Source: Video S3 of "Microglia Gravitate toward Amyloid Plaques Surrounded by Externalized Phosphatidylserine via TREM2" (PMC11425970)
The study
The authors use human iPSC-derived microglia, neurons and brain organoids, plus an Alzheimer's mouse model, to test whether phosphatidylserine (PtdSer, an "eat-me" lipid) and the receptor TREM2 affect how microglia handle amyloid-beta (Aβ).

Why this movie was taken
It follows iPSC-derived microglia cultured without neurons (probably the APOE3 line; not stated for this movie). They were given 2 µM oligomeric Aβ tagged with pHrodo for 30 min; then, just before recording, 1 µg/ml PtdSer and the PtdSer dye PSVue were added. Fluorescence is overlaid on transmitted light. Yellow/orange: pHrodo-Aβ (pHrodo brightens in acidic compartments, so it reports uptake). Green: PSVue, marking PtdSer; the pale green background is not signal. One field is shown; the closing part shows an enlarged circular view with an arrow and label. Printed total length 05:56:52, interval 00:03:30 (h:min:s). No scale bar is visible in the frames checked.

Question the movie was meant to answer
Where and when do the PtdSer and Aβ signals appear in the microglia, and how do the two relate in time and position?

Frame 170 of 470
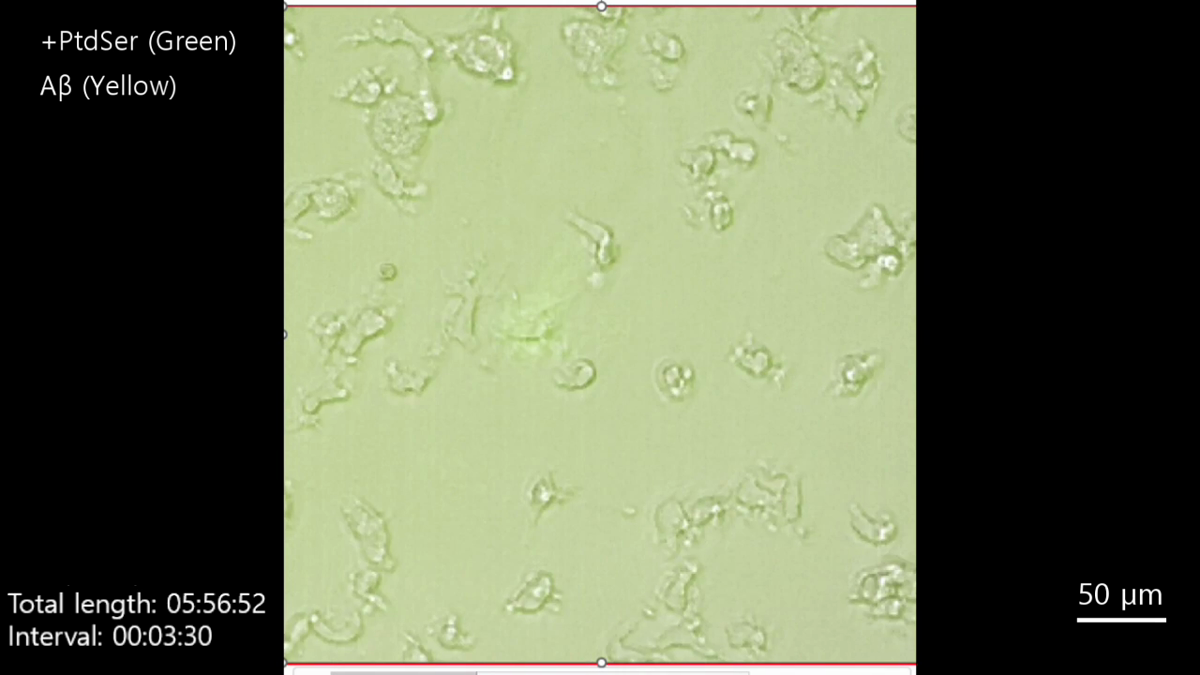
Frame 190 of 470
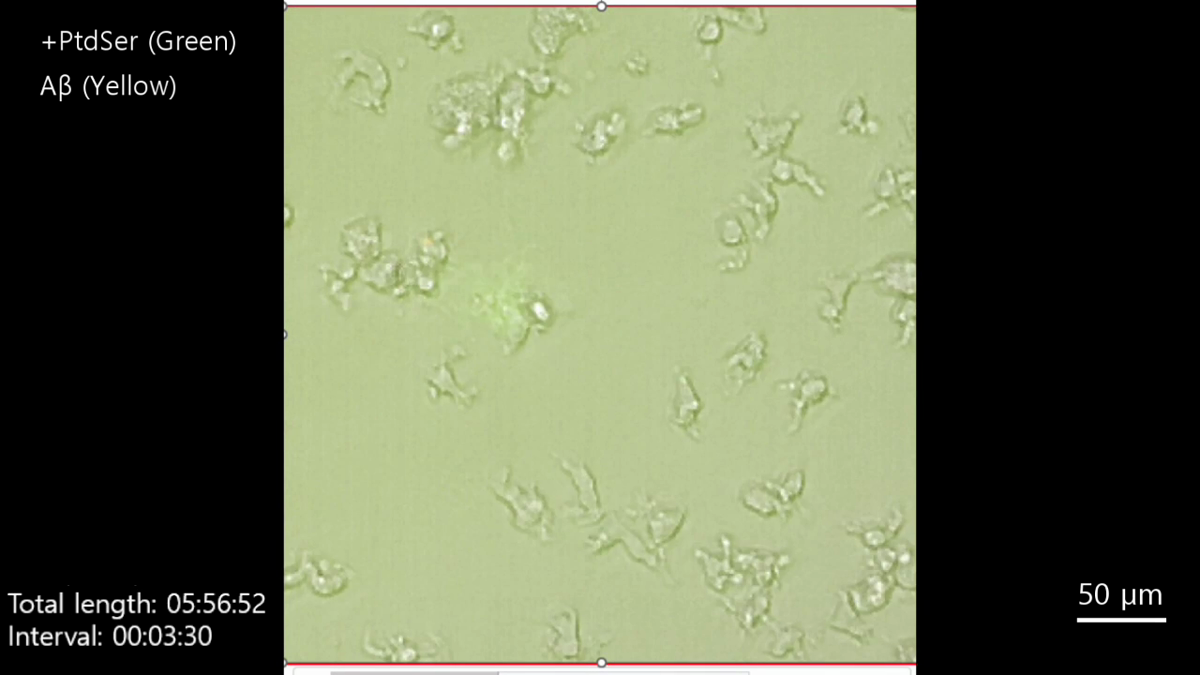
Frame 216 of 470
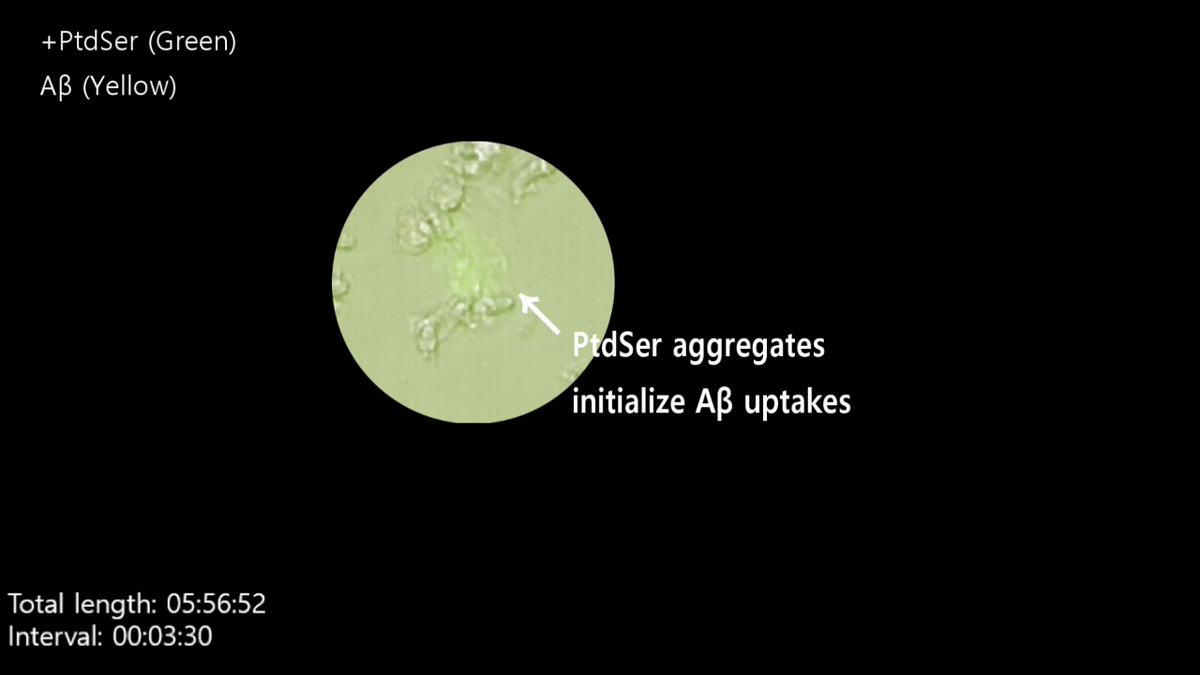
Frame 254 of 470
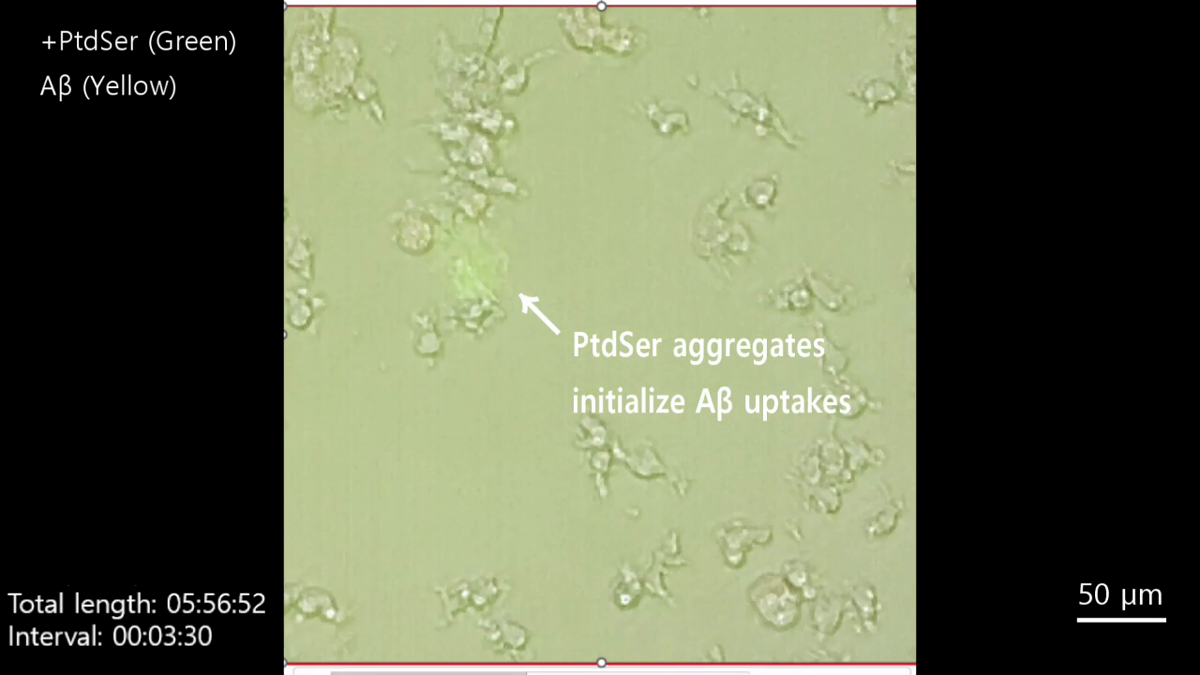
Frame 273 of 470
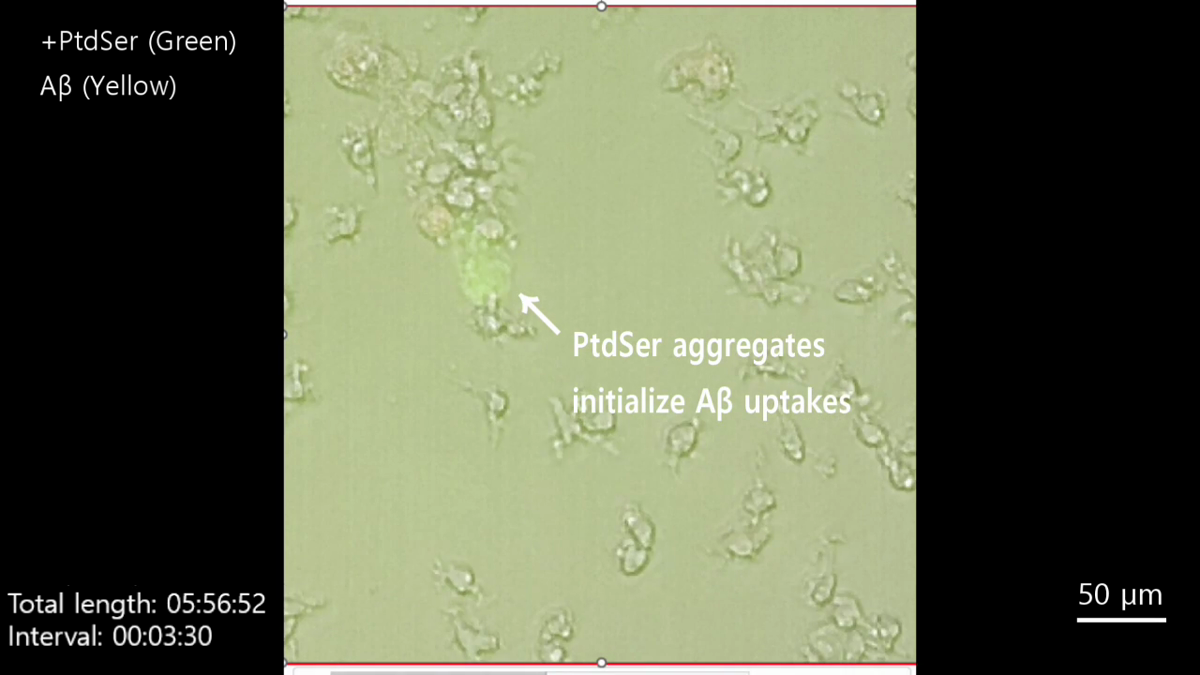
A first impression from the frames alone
Microglia seem to drag the PtdSer-rich material, then hold and compact it in place. Seen: the PSVue patch first moves about 50-60 µm toward a neighbouring microglial cluster (152-216). From about 254 to 428 its centre stays within roughly 10-15 µm, although cells arrive, leave and reshape around it. Over the same period it shrinks from a wispy 40-70 µm area to a core about 25 µm wide. Transport therefore precedes compaction. Established: in Alzheimer's models, microglia surround and compact amyloid plaques, partly through TREM2. Inference: the cells may be treating a soft lipid deposit in a similar way, gathering, pinning and compacting it instead of eating it piecemeal. The notes describe the dragging and the condensation but not the switch from mobile to anchored. Adhesion to the dish, or one cell carrying the label and rounding up, would look similar.

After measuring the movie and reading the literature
One lipid-dye patch shifts, stops and shrinks
In one movie, one fluffy patch carrying a lipid dye moves about 60 micrometres and then stays nearly still for about four hours while immune cells come and go around it; it shrinks during both phases, and whether the cells cause this was not tested.

The test that matters cannot be made here: no cell-free well, TREM2 loss, optical sections or second patch was available, and my test of pull direction failed. What follows describes 1 of 1 PSVue patch.

A fibrous labelled patch appears among cultured human microglia within about one image step (absent at 149, present at 153). The recording is edited, with about 37 distinct images, roughly 9.4 min apart by matching to Fig. 2c.

Seen: after separating green from orange, the patch centre shifts 59.5 um between 152 and 206. It first wanders, including a 15 um reversal, and most of the shift comes after 178. In all 26 images from 254 to 423 it lies within 10.8 um of its mean, rms 5.7 um. A fixed speck drifts only a few micrometres the other way. A neighbouring orange cell travels about 87 um while the patch moves about 11 um.

The patch also condenses: half its light lies within 22 um at first, 16 um by the end of the move, and 9-12 um from image 329. Shrinkage therefore accompanies transport, against the first reader's order. Total green is not constant: it rises about 25% by aperture and 2.5-3-fold by threshold, then falls where orange overlaps. So gathering of existing label is visible, but added label, as the paper's 'PSVue signals increased' implies, is not excluded. Refocusing could mimic part of the narrowing.

Inferred: separate cells with stretched processes sit at its edges, so shared pulling and folding is the likeliest cause, about even odds. The wells were Matrigel-coated, and a matrix or debris flake with incidental dye would look alike. Dish adhesion could explain the hold. One retracting cell is less likely.

Comparison speaks against a PtdSer-specific effect. In S2 without PtdSer, 1 of 1 large pHrodo cluster moved then held; with PtdSer, one of two kept drifting. No other opened movie follows a PSVue patch in this format.

Fig. 2c pictures the wispy-to-compact change; the passages read do not measure it. Figs 1, 3-6 and S1-S9 were not viewed as images. The nearest paper opened, PMC11621353, shows by depletion that microglia compact plaques in mice. What remains new is a tracked description of one patch in a dish, of modest interest until repeated with cell-free and TREM2-null wells.

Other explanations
1. Matrigel or debris flake moved and contracted by cell traction, dye incidental (about 30%). FOR: Matrigel-coated wells, sudden arrival, fibrous look. AGAINST: lasting label; dye specificity untested here.
2. One dying or spread cell carrying the label retracts and rounds (about 10%). FOR: final core is cell-sized. AGAINST: first spread about 33 um in radius (R80), unlabelled separate cells at its edge. Not excluded without sections.
3. Remaining 10%: chiefly settling or refocusing plus ongoing dye uptake. FOR: sudden arrival; rising thresholded total. AGAINST a full account: 60 um sideways shift.
Cutting across these: dish adhesion could explain the hold equally well. Stage drift is excluded for the net shift. Background green falls from 16 to 9 but is subtracted locally. Generic clustering is supported by S2 without PtdSer.

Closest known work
PMC11621353 (opened by passage), the nearest opened: microglia compact late amyloid plaques in App NL-G-F mice, shown by depletion. Same: compaction attributed to microglia. Differs: Abeta in brain over months, with a depletion test; here a PSVue-labelled patch in a dish over hours, no test of cause. Left as new: only a tracked description of one patch.
PMC11425970 (source, opened): Fig. 2c pictures this event and reads it as uptake.
PMC7046459 (abstract only): Trem2 loss makes plaques more diffuse.
PMC11660520 (abstract only): microglial processes reach through diffuse plaque shells.
Six searches (open titles and abstracts) showed no live tracking of microglia moving and compacting a PtdSer-labelled deposit.

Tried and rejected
Fixed-threshold G-R area: its collapse after 396 is orange overlap; replaced by unmixing and encircled energy. 'Transport first, compaction later': rejected, R50 falls 22->16 um during transport. Drift as cause of the net shift: rejected. My first wording that total green is conserved: withdrawn; it rises about 25% by aperture and 2.5-3-fold by threshold, the latter partly from dim pixels lost early. Cell-mass direction against patch step: failed (nan). S2 as repeat: mixed. Failed scripts: checks.

